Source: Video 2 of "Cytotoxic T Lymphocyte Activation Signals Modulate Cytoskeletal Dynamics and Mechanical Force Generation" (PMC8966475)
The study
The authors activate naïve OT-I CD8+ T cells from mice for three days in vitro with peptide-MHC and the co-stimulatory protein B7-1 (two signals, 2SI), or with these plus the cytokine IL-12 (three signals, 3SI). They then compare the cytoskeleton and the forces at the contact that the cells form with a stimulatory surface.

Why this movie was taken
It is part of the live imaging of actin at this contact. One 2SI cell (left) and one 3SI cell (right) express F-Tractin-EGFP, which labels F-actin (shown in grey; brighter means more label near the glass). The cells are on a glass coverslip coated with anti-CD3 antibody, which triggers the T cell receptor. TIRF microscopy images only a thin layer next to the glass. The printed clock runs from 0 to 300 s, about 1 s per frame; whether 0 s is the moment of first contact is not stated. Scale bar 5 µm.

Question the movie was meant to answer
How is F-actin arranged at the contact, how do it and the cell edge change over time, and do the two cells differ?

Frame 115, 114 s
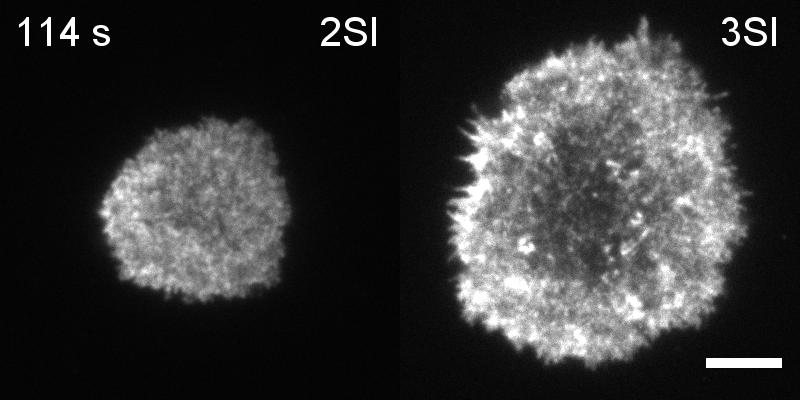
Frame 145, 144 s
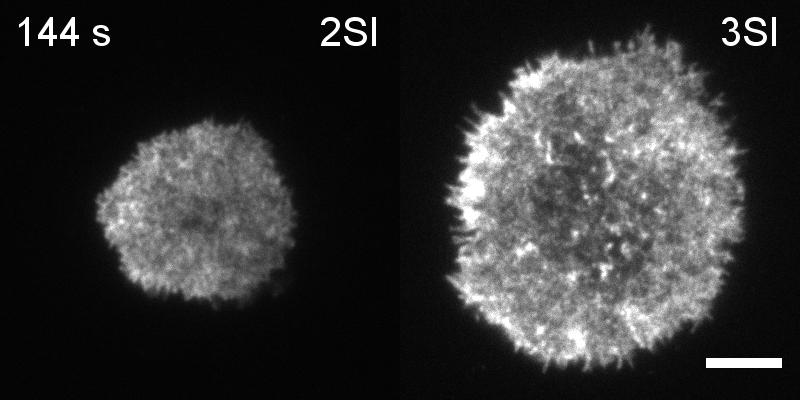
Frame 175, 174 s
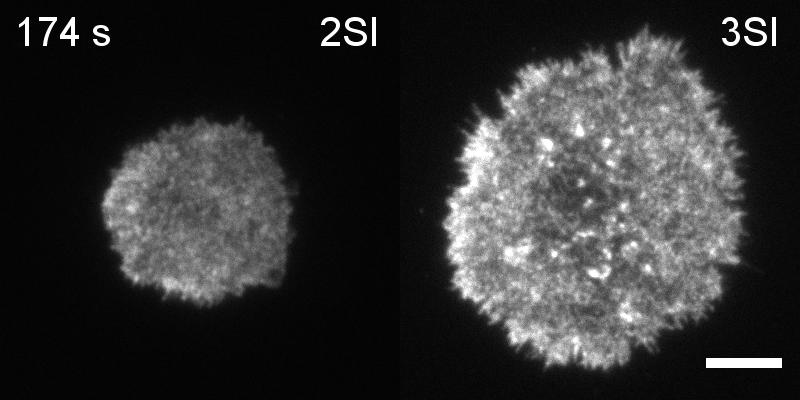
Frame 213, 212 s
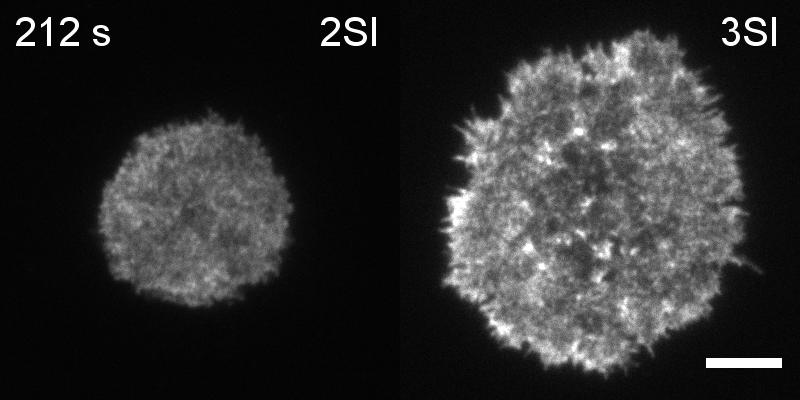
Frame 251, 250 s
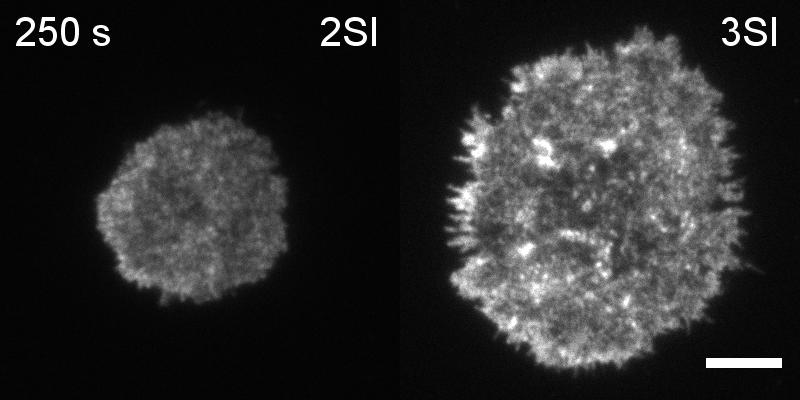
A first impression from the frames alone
Central actin foci reuse a few fixed addresses for one to two and a half minutes. Seen in the sampled frames: the mid-central site carries a punctum or focus in nearly every sampled frame from about 144 s to 300 s, within roughly half a micrometre. The punctum that fades after about 226 s and the large focus that grows from about 263 s, treated as different structures in the notes, sit at this same address. The lower flank-side site, first ring-like at 111-120 s, is occupied from about 102 s to 257 s. Two upper sites about 4 µm apart stay in place from about 174 s to 257 s; the one opposite then fades, while the flank-side one persists as a small rod. Shape and brightness at each address change within about 10 s, and rim actin flows inward meanwhile. Known: F-actin foci in T cells can form at receptor clusters. Inference: a long-lived nucleating platform (receptor cluster, adhesion, clathrin or membrane compartment, or an antibody clump on the glass) outlives the short-lived actin it repeatedly assembles. Minute-scale address memory is more specific than 'foci drift slowly'.

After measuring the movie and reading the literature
Central actin dots stay put for minutes
In one killer T cell pressed on antibody-coated glass, four central sites each held bright actin without a break for about one and a half to two and a half minutes while the actin brightened, dimmed and changed shape; what holds it there was not tested.

What holds these actin foci in place was not tested: no receptor, WASP, adhesion or antibody channel exists, and no second F-tractin 3SI movie can be opened.

When a cytotoxic T cell spreads on anti-CD3 glass, actin clears from the middle of the contact and then returns. In this three-signal cell the interior fills from about 100-140 s with bright dots, hooks and small rings. The first reader proposed that these reuse fixed addresses. The addresses are real: at 4 of 4 named sites a focus stayed within 0.47 µm in every frame of the stated windows, 83-156 s. Frames do not repeat and drift is about 0.1 µm. Such long occupancy covers 13.3% of the core, against 0.7-2.1% after shuffling 20 s blocks, or 3.2-4.6% with smaller shifts. The upper-flank site is really two neighbouring spots.

'Reuse' does not hold there: 0 of 4 sites went dark. The mid-central punctum that dims after 226 s and the large focus after 263 s are one continuously occupied site. Its neighbours behave variously. Most linked foci last only 14-17 s (median), and a few long ones travel about a micrometre. Among 25 other sites that went dark and could be followed, 9 relit within 60 s and 16 did not; 14% was expected nearby (p=0.004). Those controls were not matched for having held actin before.

The leading inference is actin nucleated at TCR clusters pinned by glass-bound antibody. The nearest paper I opened, Kumari 2015, shows WASP-dependent foci at TCR clusters that travel on fluid bilayers and form on immobile anti-CD3 dots. A plain rival is a long-lived actin body that slowly remodels; continuous occupation and a pattern correlation of 0.74-0.85 at 10 s fit it. My flow measurement cannot separate them: it found none in the centre, but its rim speeds are far below the paper's. Antibody clumps remain possible, since two named places were also bright early, although the early and late maps are uncorrelated.

Other evidence limits the claim. The 2SI cell shows no such sites at the same contrast, but it is one dimmer cell. Persistent pattern also appears in MLC, and weakly in EB3 by run length. Another 3SI cell in Fig 3A lacks prominent foci, and fixed 2SI cells in Fig 1 show some.

The passages and figures opened report depletion, recovery and flow, not foci. This is a sound observation in one cell with a probably ordinary cause. Labelled anti-CD3, TCR and WASP, with FRAP at one site, would decide it.

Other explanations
1. Slowly remodelling persistent actin bodies with no separate platform. For: 0 of 4 named sites emptied; pattern correlation 0.74-0.85 at 10 s; no measured central flow (inconclusive). Against: 9 of 25 other sites relit, above nearby expectation. About 30%.
2. Podosome/invadosome-like or adhesion protrusions. For: pulsing, rods, rings. Against: no ICAM-1 in the coating passage, irregular shapes; no adhesion label. About 10%.
3. Antibody clumps or topography on the glass. For: fixed in the laboratory frame; the mid and upper-flank places also crossed threshold early (mid 2-19 and 34-49 s; upper flank 0-26 and 44-79 s). Against: map-wide early-late r=-0.07; lower flank and upper opposite fade while still covered. About 7%. A labelled-antibody image is needed.
4. Actin coats on granules or endocytic sites. Lamp1 spots in another cell change within 10 s by eye; no dual-colour test. About 3%.
5. Repeated frames, drift, pure chance: excluded for the long occupancy.

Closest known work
Nearest: PMC4355629 (opened, passages; Kumari 2015): WASP/Arp2/3 foci at TCR microclusters, continual nucleation; on bilayers they travel at about 6.6 µm/min and go out at the cSMAC; immobile anti-CD3 microdots on glass fix where actin forms. Differs: CD4 cells, ICAM-1, printed dots. 
PMC7049817 (opened, passages; Kumari 2020): 210 s kymographs of foci; half-life about 3 times that of lamellar fluctuations, lifetime said to be at least an order of magnitude below podosomes. Differs: no site recurrence in what I read.
PMC6917489 (opened, passages): B cell foci, most under 5 s.
PMC12936205 (opened, passages): actin waves move microclusters outward; moving, not fixed.
PMC12993941 (abstract opening): immobile ICAM-1 stops centripetal flow and centralisation.
PMC10202956 (abstract opening): oscillating myeloid podosomes.
Left as new: minute-long occupation of fixed sites in one 3SI CTL, and relighting of 9 of 25 dark sites.

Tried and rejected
Repeated frames and drift: absent or too small. Chance from focus density: rejected for long occupancy. On/off reuse at the named sites: rejected, 0 of 4. Early puncta predicting late sites: no map-wide correlation, though two named places were also bright early. Synchronous pulsing of ten sites: mean r 0.08, p=0.052, not established. Foci resisting inward flow: inconclusive, flow test may under-read. EB3 as a clean negative control: correlation decays but the run-length test still exceeds shuffles. A check returned nothing and was rerun as a check.

